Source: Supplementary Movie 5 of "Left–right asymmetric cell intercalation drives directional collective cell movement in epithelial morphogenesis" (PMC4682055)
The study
In the male pupa, the genitalia turn through 360° between about 24 and 38 h after puparium formation. The authors film the A8 tergite, a ring of epithelium around the genitalia with the A7 epidermis outside it, and study how its cells behave and what non-muscle myosin II does there, using live imaging, knockdowns and computer simulation.

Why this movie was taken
It is a close view of a few A8 epithelial cells, used to follow individual cell boundaries and the myosin II on them. The fly is sqhAX3/Y; sqh::GFP: the normal myosin II regulatory light chain gene (sqh) is mutant and a GFP-tagged version is supplied. No knockdown or drug is used. Grey-white signal is sqh::GFP; brighter means more myosin II. Single panel, anterior up, 20× objective, one image every 15 s, 193 frames (about 48 min if none were dropped). Scale bar 10 µm. The exact pupal age is not stated for this movie.

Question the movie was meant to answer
How do the length of cell boundaries and the myosin II signal on them behave over time, and are the two related?

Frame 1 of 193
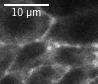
These epithelial cells belong to the A8 tergite, the ring around the male genitalia, and their shared boundaries are where contractile actomyosin meets cadherin-based adhesion. In other epithelia, myosin II pulling on junctional actin shortens a boundary, often in pulses, while adhesion, neighbour tension and the cortex inside the cell decide whether that shortening is kept or relaxes. Repeated shortening in a consistent direction can make cells exchange neighbours, so a sheet can flow without tearing. The endogenous light chain is mutant here, so Sqh::GFP should mark essentially all working myosin II; its brightness reports amount, though, not force. Following single boundaries every 15 s tests whether their length and their myosin rise and fall together.

At the start, the cells already load myosin unevenly. The transverse boundary between the large anterior cells and the smaller posterior ones carries a bright stretch and dense spots near junctions where cells meet, whereas the oblique left boundary of the slanted posterior cell is faint and patchy. Weaker, diffuse myosin lies within the cells, possibly an apical meshwork. The large anterior cells may be A7, making that line the segment border, but the frame cannot confirm this. Nor can one frame show which boundaries are shortening.

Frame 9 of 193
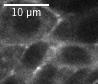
Within about two minutes the cells redistribute myosin from boundary to boundary, which suggests local, short-lived assembly rather than a fixed cable. Along the transverse line, the bright stretch and its paired dense spots persist for about the first minute, then thin into a diffuse patch. Meanwhile the cells build myosin on the oblique contact at the posterior side of the slanted cell, which ends as the brightest stretch in view. The slanted cell's left boundary sharpens midway and fades again, as a pulse would. Phosphorylation-driven filament assembly and turnover probably underlie this. The cells' dark interiors also become clearer, so a small focus shift could account for some of the fading, but less easily for the simultaneous gain next door.

The boundary between the two anterior cells straightens with little net shortening, perhaps under higher tension. Anterior and posterior cells move sideways together by roughly 1–1.5 µm; collective movement or sample drift would both fit, and no neighbour exchange is evident.

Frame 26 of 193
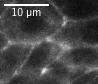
The cells continue to pulse myosin locally, and its level does not yet map simply onto boundary length. The slanted cell's oblique posterior contact loses its bright accumulation within about 45 s, partly regains it, becomes diffuse near the third minute, then rebuilds a compact cluster: recurrent assembly at one site over a minute or two. Its left boundary instead gains a continuous line of Sqh::GFP and keeps it for over two minutes, so not every rise is a brief pulse.

Between the two anterior cells, myosin thins along the boundary and stays concentrated at its end junctions, yet the boundary remains about 5 µm long. Neighbour tension may be balancing its contraction. The slanted cell's anterior edge may have shortened by about 1 µm, though its ends are blurred.

A diffuse web beside the oblique contact gives way to a thin line, then partly returns; medial myosin may be flowing to the junction, or focus may have shifted. Sideways movement continues without neighbour exchange.

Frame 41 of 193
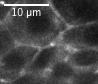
The cells uncouple a rise in myosin from lasting shortening. On the boundary between the two anterior cells, Sqh::GFP fills in as a continuous line within about 45 s, fades about a minute later and partly returns, yet the boundary ends near its starting 5.5 µm. Any dip between is about 0.5 µm, close to measurement error. Adhesion, neighbour pull or cortical relaxation probably undoes such brief contractions.

The slanted cell's anterior edge behaves differently: myosin strengthens along it about halfway through, then gathers into a compact spot at the junction, and the edge goes unevenly from roughly 3.7 to 2.8 µm. This fits contraction, but the junction to its left also travels farther than the one bearing the spot, so neighbours may be compressing it. That unequal travel argues against rigid sample drift as the only cause of movement.

The oblique posterior contact repeats its cycle, dispersing, reassembling and dispersing again. Neighbours remain the same.

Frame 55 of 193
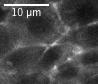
The slanted cell is losing its contact with the left anterior cell, and here high myosin and sustained shortening coincide. Over about 3.5 minutes this anterior edge shrinks from roughly 2.8 to 1.5 µm, without obvious rebound. The compact Sqh::GFP spot at its right end spreads into a bright bar along the edge about halfway through and remains strong, fitting local contraction that is retained rather than relaxed.

The left junction again travels farther, while the left posterior cell's contact with the same anterior cell lengthens by about 1.5 µm. That cell's spreading or pull could therefore contribute. If the short edge disappears, the left posterior and right anterior cells could meet, but no exchange has occurred yet.

The boundary between the anterior cells first lengthens slightly, then drops from about 6 to 4.6 µm late on; its blurred anterior junction makes this provisional. Along the oblique posterior contact, myosin disperses and reforms foci again, so pulsing continues alongside the sustained signal.

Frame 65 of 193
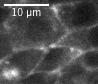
The slanted cell stops losing its contact with the left anterior cell, even though myosin there stays high. Over these 2.5 minutes its short anterior edge shortens no further and may regain about 0.5 µm, close to measurement error. Sqh::GFP condenses into a compact cluster on this edge, and a second cluster forms just beyond the left junction, on the left posterior cell's edge. Contractile pull from that neighbouring edge could oppose further shortening, so amount of myosin alone does not predict length. No neighbours have exchanged.

The boundary between the anterior cells stays near 4.5 µm while its myosin becomes faint and beaded. Its clearer anterior junction supports the earlier drop, and suggests the shorter length can be held without strong myosin.

Along the oblique posterior contact, foci disperse into a web and then a line forms, continuing the cycle. Beside the left posterior cell's far corner, a broad patch brightens progressively over the last minute or so. It could be a medial-cortex pulse, or a bright body coming into focus at another depth; which cell owns it, if any, is unclear.

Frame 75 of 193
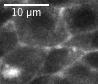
The boundary between the two anterior cells now shortens while its myosin rises. Within about a minute Sqh::GFP replaces the faint beads with a continuous line. The boundary then contracts from roughly 4.6 to 3.5 µm and ends without visible rebound, even as signal thins between its ends. This fits contraction followed by retention, probably by adhesion or cortical remodelling.

The slanted cell keeps its short anterior edge at about 2–2.5 µm, possibly lengthening slightly, despite clusters at or near both ends. Pulls from adjoining boundaries could offset shortening there. Its left boundary meanwhile loses its myosin line and becomes diffuse; focus may contribute, though nearby contacts stay sharp. The left anterior cell's posterior margin bends into a smoother arc, and no neighbours exchange.

Along the oblique contact, foci gather near its posterior corner, then a line returns. The intense patch by the left posterior cell persists throughout and lags the moving junctions, which weakens my earlier medial-pulse reading; it may lie at another depth.

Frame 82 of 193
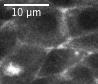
The boundary between the two anterior cells goes on contracting, from roughly 3.5 to 2.8 µm, and its myosin again strengthens. Sqh::GFP is beaded at first, then builds a thick bar after about a minute. The added shortening is near measurement error but extends the earlier trend, so a second pulse may be ratcheting the boundary down.

Just anterior to it, the left anterior cell's contact with its other neighbour shows that myosin need not shorten a boundary. Sqh::GFP gathers at its anterior junction within 15–30 s, then a line extends from there and blurs. The contact straightens but stays near 6 µm, so tension may be rising against a balanced load. Myosin flow from the junction or local assembly could both explain the line.

The slanted cell keeps its short anterior edge, without neighbour exchange. Its oblique contact condenses from a web into a line, then fragments, while its left boundary regains a faint line at the end.

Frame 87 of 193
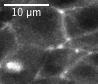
The anterior-cell boundary keeps the shortening it has gained while its myosin reorganises. Sqh::GFP breaks from a thick bar into a small web midway, then resolves into two dense junctional spots joined by a thin line. Over 75 s the boundary goes from about 2.8 to 2.5 µm, too little to count as a new contraction but with no rebound as the bar disperses. This again suggests that adhesion or residual junctional tension holds the shorter length.

The left anterior cell's contact with its other neighbour condenses its myosin from a broad, hazy band into a narrow line within about 45 s, while its anterior junction brightens. Inward flow of cortical myosin or a focus change could explain this; the contact remains near 6 µm, so recruitment still need not shorten it.

The slanted cell's oblique contact repeats its cycle: a cluster builds at the posterior corner as the line dissolves into a web, then a line reforms. No neighbours exchange.

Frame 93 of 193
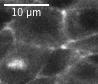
The anterior-cell boundary still keeps its short length, going from about 2.5 to 2.2 µm over 90 s, within measurement error. Its anterior junctional spot spreads into a bar along the right anterior cell's adjoining contact, while its posterior junction stays bright. Myosin can therefore leave part of the boundary without the length being given back.

The slanted cell's short anterior edge instead seems to lengthen late, from roughly 2.1 to 2.5 µm, as the myosin linking its two clusters thins. Beads meanwhile gather on the left posterior cell's edge; pull from there could be drawing the left junction away, a tug-of-war between neighbouring boundaries.

On the 6 µm contact further anterior, Sqh::GFP concentrates in the anterior third and blurs posteriorly, with no shortening. The oblique contact forms a line within 30 s, then disperses into a web as the nearby spot on the right anterior cell's margin weakens. The intense patch dims and breaks up in the last 30 s; its origin remains unclear. No neighbours exchange.

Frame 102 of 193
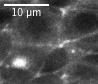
The left and right anterior cells go on losing their shared boundary while myosin still bridges its ends. The bar linking the two junctional spots stays near 2 µm long, but the foot of the left anterior cell's 6 µm contact slides back along it toward the posterior spot, from nearly 2 µm away to 1 µm or less over 2.25 minutes. What is left of the anterior-cell boundary is therefore very short, and more of the bar now probably lies on the contact between the right anterior cell and the cell sharing the 6 µm contact. That contact also fills from separate segments into a continuous myosin line, so pull along it could be helping to draw the right anterior cell away.

On the 6 µm contact itself, the narrow line broadens and fades while its anterior junction stays bright; cortical dispersal or boundary tilt could explain this, and its blur limits how exactly its foot can be placed.

The slanted cell's anterior end narrows: late on, its left boundary resolves as an oblique strand curving into the posterior spot, so its edge with the left anterior cell is nearly lost too. Its oblique contact sharpens for about a minute, then disperses, leaving a spot at its posterior corner.

The intense patch recovers and compacts, moving opposite to the junctions, so its earlier dimming was not disassembly and it may not be junctional.

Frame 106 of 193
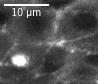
The left and right anterior cells have probably lost contact, as the foot of the left anterior cell's 6 µm contact passes the myosin bar. Over about a minute this contact shifts from above the bar's posterior spot to roughly 1 µm on the left anterior cell's side of it. The linked spots have merged into a bar about 2 µm long, but it can no longer be their shared boundary: it now marks the tip of the right anterior cell and the adjoining margin of the cell sharing the 6 µm contact. Myosin therefore remains dense where the boundary collapsed. Blur at the foot keeps this reading provisional.

Along the 6 µm contact, a diffuse myosin band condenses into a narrower line through the middle and posterior part, while its anterior junction loses its compact spot. Cortical flow from the junction could explain this, as could local assembly plus junctional disassembly; the length barely changes, so recruitment need not shorten the contact. Farther along, Sqh::GFP thins on the right anterior cell's contact.

The slanted cell's left boundary ends as a clearer strand meeting the transverse line at or within about 1 µm of the bar, close to the foot of the 6 µm contact. Its edge with the left anterior cell is therefore nearly lost, and four cells may be converging on one junction. Its oblique contact disperses myosin into a web again, including the spot at its posterior corner.

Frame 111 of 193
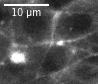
Four cells now meet at or near a single junction, and the left and right anterior cells have probably separated. As the left anterior cell's 6 µm contact sharpens, its posterior end reaches the transverse line almost exactly where the slanted cell's left boundary arrives, so the left anterior cell, the cell sharing the 6 µm contact, the left posterior cell and the slanted cell all converge there. The Sqh::GFP bar at the tip of the right anterior cell condenses within 45 s into a compact spot of about 1.5 µm, and the foot of the 6 µm contact moves from about 1.1 to 1.8 µm away from it. That short stretch is probably a new contact between the cell sharing the 6 µm contact and the slanted cell, with the spot at its right-hand end.

The 6 µm contact gains a continuous myosin line without shortening. Over the last 30 s myosin also strengthens along the right anterior cell's contact leading from the spot, so tension probably converges there from several cells. The slanted cell's edge with the left anterior cell has shrunk to about a junction's width. Its oblique contact condenses from a web into a line, repeating its cycle.

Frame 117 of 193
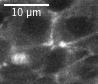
The cells resolve the four-cell junction and have probably completed a neighbour exchange. The left and right anterior cells have separated, and the cell sharing the roughly 6 µm contact now meets the slanted cell along about 2 µm. The right-hand myosin spot moves away from the base of the 6 µm contact, from about 1.8 to 2.5 µm over 90 s. By the end the slanted cell's left boundary stops about 1 µm short of that base, so a second contact, with the left posterior cell, may be starting between them while the left anterior and slanted cells part. Myosin along both stretches falls while Sqh::GFP stays concentrated at their ends; pull from the flanking contacts could draw them open. With such small gains the second exchange remains provisional.

At the left end, diffuse myosin condenses within about 45 s into a bright bar on the left anterior cell's posterior margin, providing a possible opposing pull. The 6 µm contact meanwhile breaks into beads nearer this end; its forked anterior junction makes any shortening uncertain.

The oblique contact continues its cycle. The intense patch dims and turns textured, as it did before recovering earlier.

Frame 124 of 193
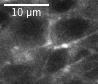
The neighbour exchange now looks secure, because the newest contact keeps growing. The left anterior cell's junction and the right-hand myosin spot separate from about 2.5 to 3.5 µm over 105 s. Much of that gain is a dim stretch, lengthening from about 1 to 1.6 µm, between this junction and a smaller spot where the slanted cell's left boundary ends. This growing, myosin-poor part is probably the left posterior cell meeting the cell that shares the 6 µm contact, with the left anterior and slanted cells now apart.

The slanted cell's anterior edge, by contrast, fills with Sqh::GFP during the last 45 s or so, when its two end spots join into a bar. It lengthens briefly to about 2.7 µm and returns to about 2.3 µm, so its pull may help open the dim contact beside it.

The 6 µm contact becomes hazier, and its anterior end is too blurred to judge shortening. The oblique contact gathers a cluster partway along as its posterior corner fades. The intense patch spreads and dims further than before, which fits loss of focus or breakdown of whatever it is.

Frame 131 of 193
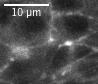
The cells keep opening the new contact, so the neighbour exchange holds. Between the left anterior cell's junction and the small spot at the slanted cell's left corner, the contact grows from about 1.6 to 2.4 µm in 105 s. It becomes poorer in Sqh::GFP as it lengthens, apart from a faint bridge midway. The slanted cell's anterior edge remains near 2 µm as its bar splits into two spots, then rejoins. It therefore keeps its myosin without shortening, and pull from both sides probably stretches the weak contact.

A boundary between the slanted cell and a small cell to its right becomes clearer just posterior to the bright spot. The right anterior cell resolves as a wedge, its two margins converging on that spot, so it keeps little contact with the slanted cell. This fits the right anterior cell being displaced away from the left anterior cell.

The cell sharing the 6 µm contact gains myosin beads along its anterior margin within about a minute. The 6 µm contact itself narrows without clear shortening.

The oblique contact's compact focus disperses into a web, then leaves a streak nearer its posterior corner. The intense patch recompacts and brightens, so its fading was again reversible.

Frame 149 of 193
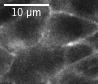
The cells extend the new contact strongly, making the neighbour exchange hard to reverse. From the left anterior cell's junction to the bright myosin spot, the span grows from about 4 to 7 µm over 4.5 min. Most of the gain comes from the left junction retreating while the bright spot moves little, so pull from the left anterior side, or spreading of the cells on either side of the contact, probably contributes.

At that junction, Sqh::GFP peaks early, then spreads into a web, briefly regathers and disperses. Extension continues throughout, so it needs no steady myosin focus there. The 6 µm contact tilts and may reach about 7 µm.

A faint boundary runs from just below the bright spot to the oblique contact and meets it at a three-cell corner; it separates the slanted cell from the small cell on its right. The slanted cell's left boundary fades from view midway, so the later span combines the contacts with the left posterior and slanted cells. By the end the bright spot, stretched along the contact, reaches past this right-hand boundary, so the cell sharing the 6 µm contact may be starting to touch the small cell too.

Myosin extends from the bright spot along the right anterior cell's anterior margin. The oblique contact cycles again from focus to line, and the intense patch brightens, then dims.

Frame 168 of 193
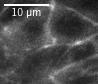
The cells stop extending the new margin steadily and hold it in a reversible tug-of-war. From the left anterior cell's junction to the bright myosin spot, it falls from about 7 to 5.5 µm over the first 2.5 min, as myosin gathers into a dense cluster at that junction and a thin line links the two ends. Within another 1.5 min the cluster shrinks and the span returns to at least 7 µm. Measured instead to the slanted cell's right-hand boundary, which is less affected by the spot's own movement, the change is smaller, roughly 6 to 5 and back to 6 µm. The contraction was not retained, and part of the later gain is the spot sliding away along the margin.

Finally, myosin forms a bar on the left anterior cell's posterior margin and a hook at the base of the former 6 µm contact, which bends toward the bright spot. Local pull probably drives this, though tilt could contribute.

That former 6 µm contact gains a continuous myosin band, yet lengthens from roughly 7 to 8 µm or more and swings toward the anterior–posterior axis; it may be under tension from its ends. Faint oblique strands appear within the slanted cell; whether they are cortical bundles or a tilted boundary is unclear. The intense patch disperses, while the oblique contact keeps cycling.

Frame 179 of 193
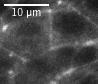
The cell sharing the long contact holds its new margin open and probably gains a further neighbour. The bright myosin spot travels about 2.4 µm along the transverse line in the last 1.5 min, while the notch where the slanted cell meets the small cell on its right moves only about 1 µm. The spot ends more than 3 µm beyond that notch, leaving a thin line over the small cell. So the cell sharing the long contact now probably touches the small cell as well, as the tip of the right anterior cell withdraws ahead of the myosin. The margin up to the notch stays near 5–5.5 µm; it includes the contacts with the left posterior and slanted cells, whose mutual boundary cannot be resolved.

At the margin's left end, the myosin hook disperses through a web, and the former 6 µm contact straightens to a thin line about 8 µm long. Release of local pull would explain this.

At the anterior end of that long contact, one myosin spot splits into two that separate from about 1 to 3 µm. Another junction may be opening, but no boundary between them is resolved.

Inside the slanted cell, the oblique strands give way to a short-lived spot and then vanish. A spot also appears late at the far side of the left posterior cell, junctional or cortical. The oblique contact fades, then builds a bar, and the intense patch recompacts.

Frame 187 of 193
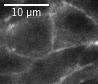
The left anterior cell appears to contract its posterior margin, this time with myosin and shortening together. From the base of the long contact to the junction on its left, that margin goes from about 6.5 to 5 µm in two minutes, while Sqh::GFP replaces a dim gap with a continuous line. Most of the change comes from the left junction moving in. That junction's blurred start makes the size approximate, and a sharper focus could exaggerate the gain.

By contrast, the long contact rebuilds a continuous myosin band yet stays near 8 µm. The new contact also gains a line, without clear shortening from 5–5.5 µm. At the long contact's anterior end, the two spots separate from about 3 to 3.7 µm and a thin line briefly joins them, supporting an opening boundary there.

A faint boundary now descends from the left junction toward the earlier spot in the left posterior cell, so that spot was probably junctional, not medial. The intense patch disperses, then reforms where the left anterior cell's anterior margin seems to end. The oblique contact loosens into a web beside a line.

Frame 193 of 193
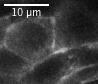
The cell sharing the long contact runs a cortical myosin pulse that appears to feed into the new contact. Within about 30 s Sqh::GFP gathers as a web just inside its posterior-left corner. It condenses into a dense cluster by 60 s, then spreads against the new contact and ends as a bar about 3 µm long. This order suggests cortical flow to the junction, although the last step coincides with a focus jump, when this cell's anterior margin disappears. The new contact stays near 6 µm, so any pull has not yet shortened it.

The left anterior cell's posterior margin holds near 5–5.5 µm as its line becomes diffuse, so the earlier contraction neither continues nor clearly rebounds. At its left junction, a boundary briefly resolves between two posterior cells, confirming a three-cell corner. The anterior spots reach about 4–4.5 µm apart with a line between them before focus changes, further supporting an opening boundary.

Across the movie, myosin pulses accompany some shortening, but whether it is kept varies with the boundary and probably with its neighbours' pull.

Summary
The A8 cells probably move as a sheet by changing neighbours: actomyosin shortens some contacts, adhesion keeps the cells joined, and new contacts open. Throughout, Sqh::GFP assembled, dispersed and reformed locally, often within a minute or two.

For about 10 min the boundary between the left and right anterior cells stayed near 5–6 µm despite myosin pulses. It then shortened in steps, to about 4.6 µm by 13.5 min, 3–3.5 by 18.5 and 2.2–2.5 by 23, and was probably lost at 25–27 min. The slanted cell's contact with the left anterior cell fell to about 1.5 µm by 13.5 min, stalled near 2–2.5 µm, and collapsed at about the same time, leaving a four-cell junction.

From there the cell sharing the long contact gained neighbours: first the slanted cell, then, from about 29 min, the left posterior cell, across a contact that grew from about 1 to 2.9 µm in 5 min as its myosin fell. Later, as the right anterior cell withdrew, it probably also reached a small cell to the right of the slanted one. Its new margin lengthened until about 37 min, shortened and recovered by 42, and ended near 6 µm. After about 35 min that margin cannot be divided between the left posterior and slanted cells.

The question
Partly. Length and myosin are related, but not one to one. Myosin rose by roughly 40% as the anterior-cell boundary shortened (frames 65–83), and the gain held as the signal reorganised (82–93), like a ratchet, before the boundary collapsed (93–109). The contact with the left posterior cell grew while losing myosin (117–136). The whole new margin later shortened slightly and reversibly as myosin gathered at its left junction (149–168). Against a simple rule, early pulses gave no lasting shortening (26–41), the slanted cell's edge stalled while bright (55–75), and the long contact lengthened while gaining myosin (149–168). Over the first 23 min, brightness tracked the anterior-cell boundary's length only weakly (r about −0.4) and did not track its rate of change at the same moment. Focus changes, blur and hard-to-place junctions limit the measurements. One cluster of exchanges without force measurement or perturbation cannot establish timing or cause.

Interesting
1. The anterior-cell boundary that was lost leaned, with its anterior end toward the right anterior cell. In a companion control movie (Supplementary Movie 4), most of the shrinking boundaries its authors marked at the start also lean this way, about seven to three, but marked examples are not a random sample. If such contacts shrink preferentially, exchanges could bias sheet movement to one side. Confidence is low: the oblique posterior contact leans similarly and cycles myosin without clear loss. Test by scoring myosin and fate against angle for all boundaries, including in flies with reversed rotation.

2. The contact with the left posterior cell opened with little myosin between bright ends. Low contractility may permit growth, with neighbours pulling it open; in the fly germband, new contacts elongate in pulses that correlate with contractions of surrounding cells (PMC4775222). Confidence is moderate. Test by cutting flanking contacts, or by optogenetically recruiting myosin activators to the new one.

3. In the last 1.5 min, a cortical web condensed and became a bar at the new margin, suggesting medial flow feeds junctions. Confidence is low to moderate, because focus jumped. Test with fast z-stacks of Sqh and E-cadherin, flow tracking, and photobleaching to separate flow from local assembly.

